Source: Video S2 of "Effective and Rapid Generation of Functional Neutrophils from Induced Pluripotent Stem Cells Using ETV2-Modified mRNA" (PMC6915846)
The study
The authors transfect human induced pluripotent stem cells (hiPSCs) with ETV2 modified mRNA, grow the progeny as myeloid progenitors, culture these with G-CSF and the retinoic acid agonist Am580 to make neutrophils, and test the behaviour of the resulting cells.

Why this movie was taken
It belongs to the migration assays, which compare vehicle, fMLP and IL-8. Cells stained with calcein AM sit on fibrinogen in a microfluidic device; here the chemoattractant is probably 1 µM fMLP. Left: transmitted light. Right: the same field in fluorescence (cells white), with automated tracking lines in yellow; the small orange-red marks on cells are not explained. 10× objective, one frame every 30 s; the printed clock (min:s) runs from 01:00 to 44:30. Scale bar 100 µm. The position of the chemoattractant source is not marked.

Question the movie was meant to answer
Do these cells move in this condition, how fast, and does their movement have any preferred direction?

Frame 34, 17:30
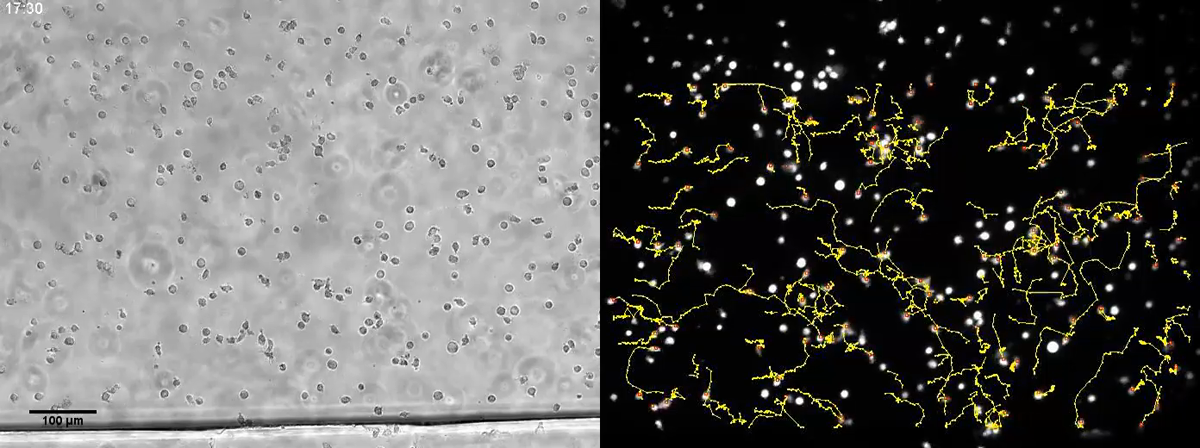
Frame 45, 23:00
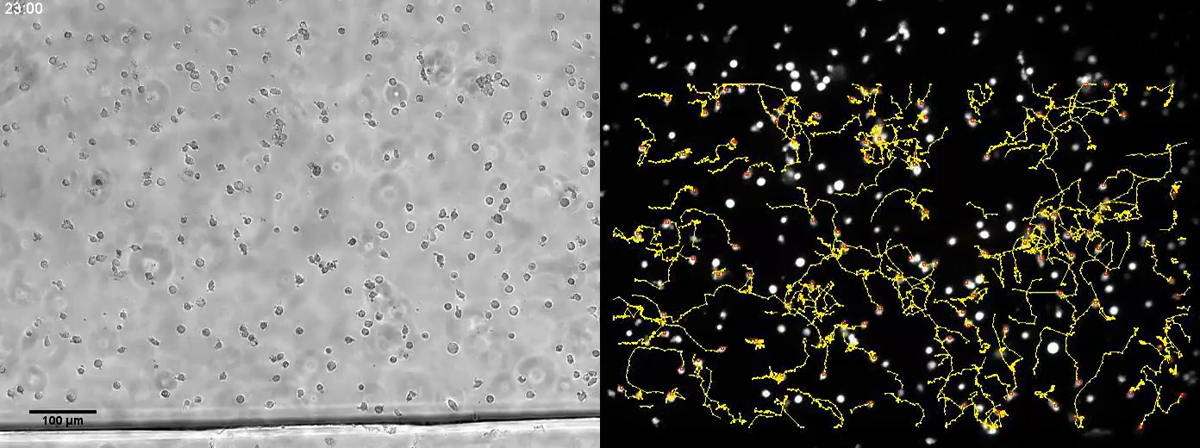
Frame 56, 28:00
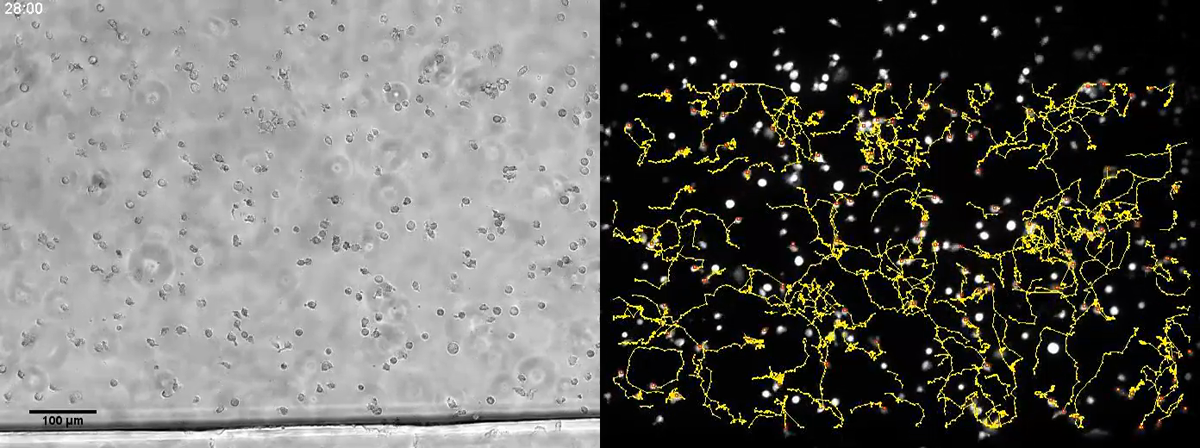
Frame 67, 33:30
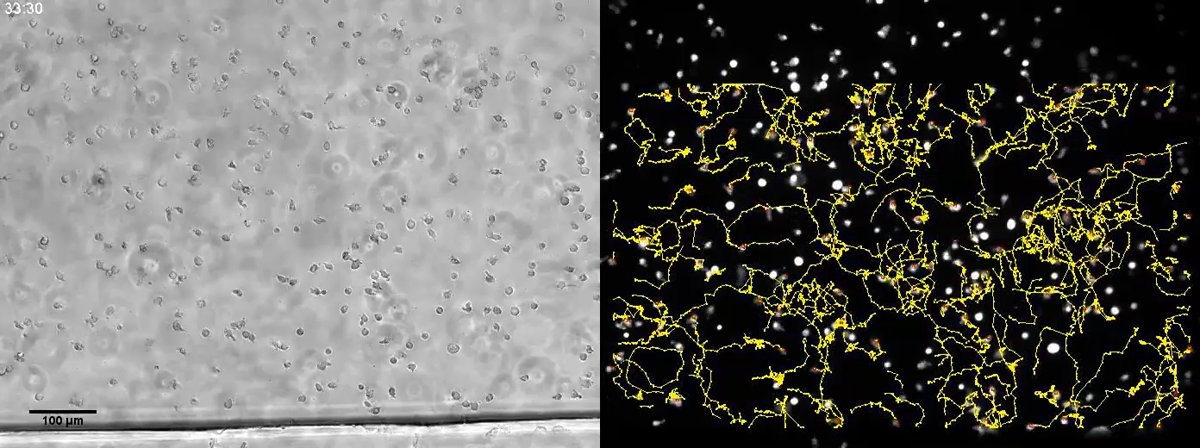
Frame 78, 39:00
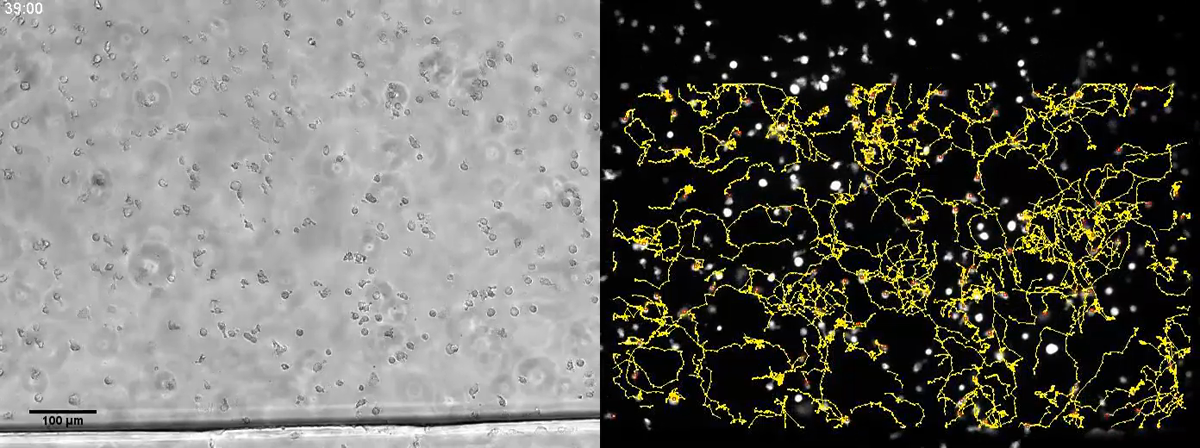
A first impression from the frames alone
Successive cells use one corridor, some in tandem. An early outward track across the upper middle of the field is later retraced inward by two tracked cells on the same line, some 20-30 µm apart (about 21:00-25:30). The leader then crosses the otherwise empty area toward the round cells by about 30:30, and a later cell creeps along the same line until about 40:30. The notes mention single cases of following. The unusual feature is repeated use of one corridor while the ground beside it stays almost unvisited. Neutrophil-lineage cells might follow deposited membrane, chemokine or altered fibrinogen, but coincidence and shared obstacles are not excluded.

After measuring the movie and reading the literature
Shared cell path is no more than chance
A line that several neutrophil-like cells seemed to use one after another was probably travelled out and back by one cell whose track label was swapped, and across 402 moving-cell tracks cells re-entered each other's old paths no more often than chance predicts.

The claim needs two things: that different cells used one line in turn, and that such reuse exceeds chance. The first is mostly not shown. The second failed for the population and cannot be tested for one place.

The geometry is real. The printed tracks share a narrow line, and a cell crosses an otherwise sparse patch by about frame 61. Frame-by-frame brightfield changes the story. The early cell moves outward until frame 17 and meets another. The two stay on their own sides and part, and the left one returns along its own line. The printed labels swap at frames 18-20, leaving a diagonal jump; my tracking links one cell over frames 1-69. Identity through contact at 30-s spacing remains an inference. The follower caught up, touched the leader at about frame 44 and turned back; the leader crossed alone. The later slow cell is undetermined: position suggests it came from the upper left, but calcein brightness favours the printed track from the right. So one of three contacts shows a clear label swap, and at most one later cell may have followed the line into its lower arm.

The first reader named the population test. In 402 motile tracks, cells stepped near another cell's position at least two minutes old in 24.6% of steps, against 25.8±0.6% for rotated tracks and 24.6-25.5% for shifted ones. Alignment with old paths was -0.005 against 0.005±0.022, and long shared runs were 8 against 8.3±2.4. Ten planted followers would have shown; five would not clearly. Segments shared by three or more cells were at chance (p=0.81). Three planted corridors were detectable there, one was not. Cells did not retrace themselves more than expected (2.2% against 2.5±0.5%, 270 tracks). Empty ground is ordinary: 31% of grid points were never visited.

Some results lean the other way. Runs of at least 20 px are slightly high (49 against 39-43, p 0.11-0.18), and the vehicle movie has a weak excess of short runs. Neighbours move in the same direction at delays under two minutes. Excluding very close pairs brings mean polarity to chance in this movie, but aligned pairs stay at 31 against 20±4. Brief tandem movement after contact is therefore unresolved, and would not be a lasting trail.

Cause is untested: no trail or labelled fibrinogen was imaged, and a substrate line was checked only by eye. The paper reports index and speed. Guiding footprints and neutrophil trails are known elsewhere; this movie adds no evidence for them.

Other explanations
1. Deposited membrane, chemokine or altered fibrinogen trail: about 5%. For: overlap within a few px; the creeper may have come along the line (contact 3). Against: no population signal at delays of 2 min or more; the follower turned away. Trails were never imaged: mechanism untested, and it cannot be tested with these files.

2. Groove or debris line: about 6%. For: blurred dark smudges and a ring lie under the path. Against: no in-focus line in the median brightfield. That was judged by eye only; no quantitative alignment test was made.

3. Short-range tandem movement after contact, without a lasting trail: about 15% as a minor ingredient (may coexist with the main explanation). For: at 0.5-1.5 min delays polar alignment is 0.479 against 0.099±0.068, and raised in both other movies. Aligned pairs stay in excess after pairs ever closer than 7 px are removed: 31 against 19.8±4.2. Against: mean polarity then equals chance, 0.313 against 0.300±0.097; at 9 px pairs are 15 against 12.6±3.7. Double detection and exclusion of overlap in the null make this unresolved. In the vehicle movie 4 pairs against 1.0±1.1 remain at 7 px, too few to use.

4. Spatial memory (a cell following its own path): about 3%. It fits one cell, but self-retracing is at chance in 270, 159 and 43 tracks in the three movies. The power of that test was not measured.

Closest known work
Nearest, opened: PMC8257581 (passages). Motile cells on micropatterned and conditioned substrates leave long-lived footprints that favour previously visited ground, for themselves and for a later batch. Same: the revisiting idea. Different: tested directly there; here neither other-path nor own-path reuse exceeds chance. Nothing remains as new.

PMC7806483 (passages): fMLP-stimulated neutrophils shed uropod trails on fibronectin; trails are said to guide following T cells and monocytes. Same cell type and stimulus; no trail is imaged here.

PMC4711796 (synopsis, passages): exosomes from the trailing edge carry LTB4 synthesis and attract neutrophils; a possible tandem mechanism.

PMC9038224 (review, passages): neutrophils do not follow predetermined tissue paths; LTB4 relay lets others follow pioneers.

PMC7804120 (dHL-60 swarming, listing only, a check, not opened). The original CXCL12-trail paper was not found by the search.

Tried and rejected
Drift up to 3.5 px, corrected. First detector with too many background hits, discarded. Identity by calcein brightness and dark area across contacts: weak for contact 1, and brightness against my first reading for contact 3; fluorescence is contaminated by the overlay and several values are unusable. I therefore dropped the claim of a second label swap. Short-delay alignment, striking at first, is mostly lost when very close pairs are excluded, but a pair excess remains at 7 px. Vehicle nematic alignment 0.218 within 3 px, null SD 0.136, 52 pairs; planting 3 followers there gives 0.308±0.067, so about 2-3 followers in vehicle cannot be excluded. IL-8 nematic 0.072 is 2 SD above the rotation null but within 1 SD of the shift null, 0.036-0.038; planting 3-5 followers gives 0.055-0.072, so a few followers cannot be excluded there either.

